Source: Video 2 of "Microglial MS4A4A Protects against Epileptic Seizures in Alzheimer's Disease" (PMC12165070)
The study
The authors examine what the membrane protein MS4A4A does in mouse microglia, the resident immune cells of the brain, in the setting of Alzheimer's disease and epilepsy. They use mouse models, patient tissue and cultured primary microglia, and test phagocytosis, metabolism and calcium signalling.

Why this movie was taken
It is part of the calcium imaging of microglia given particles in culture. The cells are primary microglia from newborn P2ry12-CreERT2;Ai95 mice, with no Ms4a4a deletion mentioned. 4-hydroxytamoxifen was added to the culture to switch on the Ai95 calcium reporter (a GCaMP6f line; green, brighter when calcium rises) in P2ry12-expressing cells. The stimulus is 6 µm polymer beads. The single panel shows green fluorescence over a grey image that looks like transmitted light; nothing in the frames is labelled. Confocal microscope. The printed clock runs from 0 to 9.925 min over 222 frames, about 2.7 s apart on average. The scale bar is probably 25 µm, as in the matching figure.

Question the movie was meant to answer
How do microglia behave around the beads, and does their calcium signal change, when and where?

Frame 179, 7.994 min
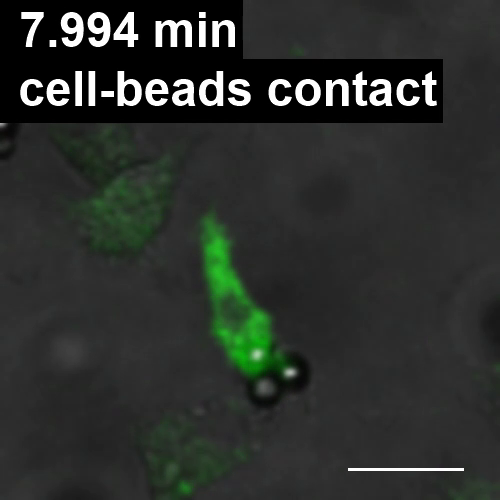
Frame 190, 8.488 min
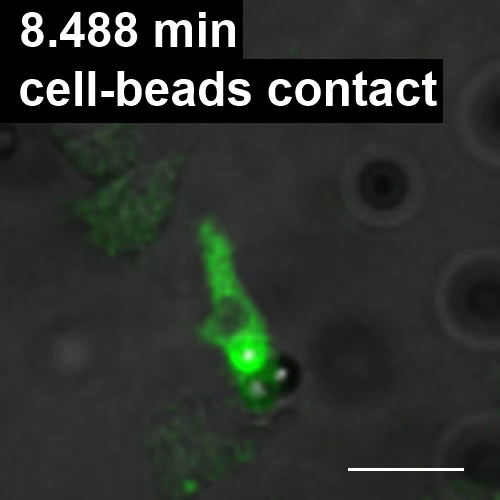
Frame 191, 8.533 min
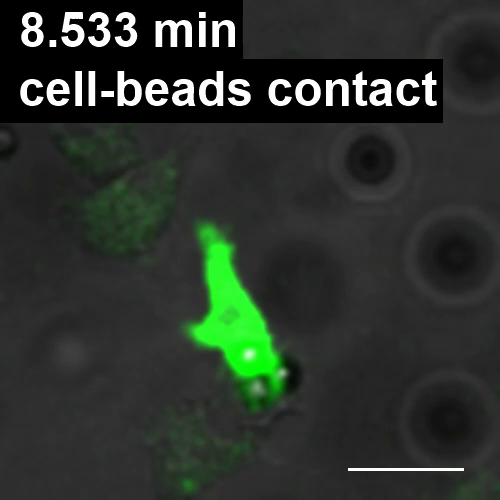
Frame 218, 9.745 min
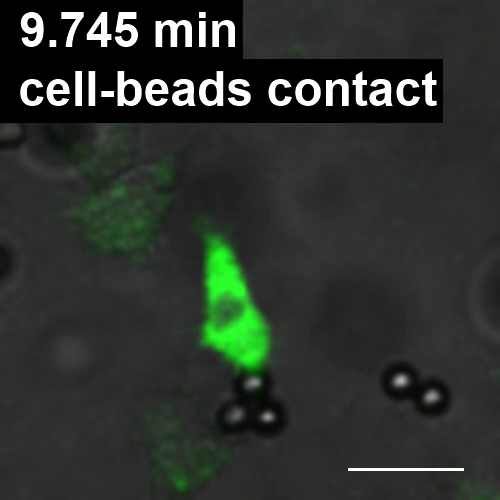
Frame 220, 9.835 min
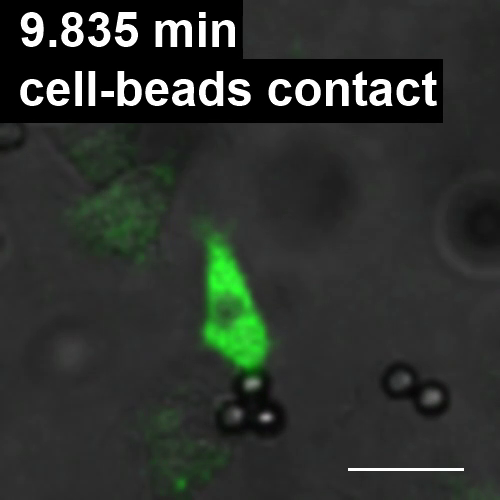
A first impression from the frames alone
Calcium signal appears at the held bead one frame before the whole cell, and the tail tip lights last. GCaMP6f forms an intense shell around the held bead at frame 190 while the body and tail stay dim. It then nears saturation through most of the cell at frame 191, with the tail tip still dimmer, and fills the tip by frame 196. This order would fit a phagocytic-site calcium domain recruiting a regenerative ER wave, with a front-to-rear direction. Two alternatives remain. The bead may act as a lens. The microscope may also scan line by line: if calcium rose during frame 190, the later-scanned bead end would look bright first without any local origin. The dim tail tip in frame 191 fits a travelling wave, but a thin tip could look the same.

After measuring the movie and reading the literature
Microglial calcium flash starts at the bead end
In the single calcium flash seen in one cultured microglial cell holding plastic beads, the signal brightened first at the end around the held bead, filled most of the cell about 2.7 seconds later and the far tail tip one frame after that; whether the bead caused it was not tested.

This rests on one flash in one cell; the other five movies cannot test it. No volume dye, blocker or contact-free control exists, so cause and mechanism are untested.

The cell holds one bead of a three-bead cluster at its leading end. Contact is labelled at 4.22 min, yet there is no whole-cell rise until 8.5 min. In frame 190 the cytoplasm around the held bead, with a thin sheet over the next bead, brightens abruptly. The ring-to-body ratio is 3.10, against 1.48 +/- 0.12 before, with no ramp. Nucleus, shaft, spike and tail are at baseline. One frame later all are near plateau except the tail tip, at 19-36% in its outer part; in frame 192 it is full. The observation holds, with two corrections: the tip fills at 192, and the first zone is the bead-facing end rather than one bead's shell.

Scan timing was the main worry. Frame 191 was taken after frame 190, so a tip still dim in 191 truly lags a bead end bright in 190. For bead end before mid-body, frame 190 must decide. The spike, left body and right arm had made only 0-15% of their rise in rows where the ring had made 58-77%, and the boundary arches over the bead. Against this, a straight line separates the zones with only 6% error in 190 and under 1% in 191, and the arm was changing shape. I judge scan timing unlikely, not impossible. A lens effect is unlikely because the bead barely moved; thinness of the tip is unlikely because dimmer parts were already at plateau.

A rearward-travelling rise at roughly 6-9 um/s is thus well supported for this event. That the bead triggered it is not shown: the bead sits at the leading end and was touched for 4.3 min first. A store-driven wave is only an inference.

The paper shows this cell in Fig. 5A,B but reports time, not place. Its stills skip the transition, and its broken axis puts the contact arrow beside the spike. By the end the beads lie outside the cell, so the recording does not end in engulfment.

The sequence is of a known kind: in macrophages a calcium-influx marker reached the phagocytic cup before the rest of the membrane in 4 of 15 cells (PMC11050620). What remains new is one microglial example with a lagging tail and a long delay. Fast, unsaturated imaging of many cells with a volume dye and blockers would be needed to go further.

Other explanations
1. Line-scan timing of a simultaneous whole-cell rise, about 4%. For: roughly horizontal boundary, low straight-line errors. Against: arched boundary, dark same-row spike and left body, tip still dim one frame later.
2. Bead lens alone, about 2%. For: ring always brighter than body, about 1.5-fold. Against: bead nearly unmoved while signal jumped 1.8-fold; neighbouring sheet also rose.
3. Volume or membrane movement at the bead in 190, about 4% for the ring, perhaps 25% for part of the sheet. For: no volume dye; bright bead-side patch in frames 127-141; the bead's transmitted maximum rose slightly, 169 to 195. Against: jump in one frame with bead still, then the whole cell.
4. Thin tail tip only looks late, about 5% for that part. Against: dimmer, presumably thinner parts (sheet 65 vs 66, arm 98 vs 97) were at plateau in 191.
5. Start at the leading end unrelated to the bead, about 30% within the best reading: bead and leading end coincide, so they cannot be separated. The 4.3 min of contact without a whole-cell rise weakens a simple contact trigger.

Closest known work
Nearest, opened: PMC11050620. In RAW 264.7 macrophages a calcium-driven membrane marker moved first to the phagocytic cup and within the next second to the whole membrane; local first in 4 of 15 cells. Same: particle site first, whole cell within seconds. Different: opsonised zymosan, influx marker, soon after cup formation. Left as new here: the order in a microglial cell with plastic beads, cytosolic GCaMP, a tail tip that lags, and a 4.3 min delay after contact, in 1 cell. It also warns that early near-phagosome 'clouds' were attributed to thin-cytoplasm optics.
PMC9184625 (opened): GCaMP6s macrophages eating apoptotic cells; oscillations and near-phagosome calcium, 7 s per frame; no such order in passages read.
PMC12772526 (opened): microglial calcium events in vivo that propagate directionally; not particle-triggered.
PMC5331284 (opened): STIM1 and microglial phagocytosis; argues for local calcium domains.
PMC7360967 and PMC10399989 (abstracts only): local calcium at phagocytic sites in other phagocytes.

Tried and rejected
Straight-boundary fit: 6% error in 190, 0.7% in 191, so it did not exclude scanning by itself; replaced by same-row and arch tests. Lamp flicker and repeated frames: none. Gradual pre-rise at the bead: none, ring/body ratio 1.51-1.66 in frames 184-189. Second whole-cell event: none in the sampled contact frames; only the local patch, near/far ratio up to 1.54 versus 1.90 in 190. Repeat in the Rhod-2 bead movie: beads not visible. Order of signal loss in frames 215-222: tip falls earliest, but it is also retracting, so not used.

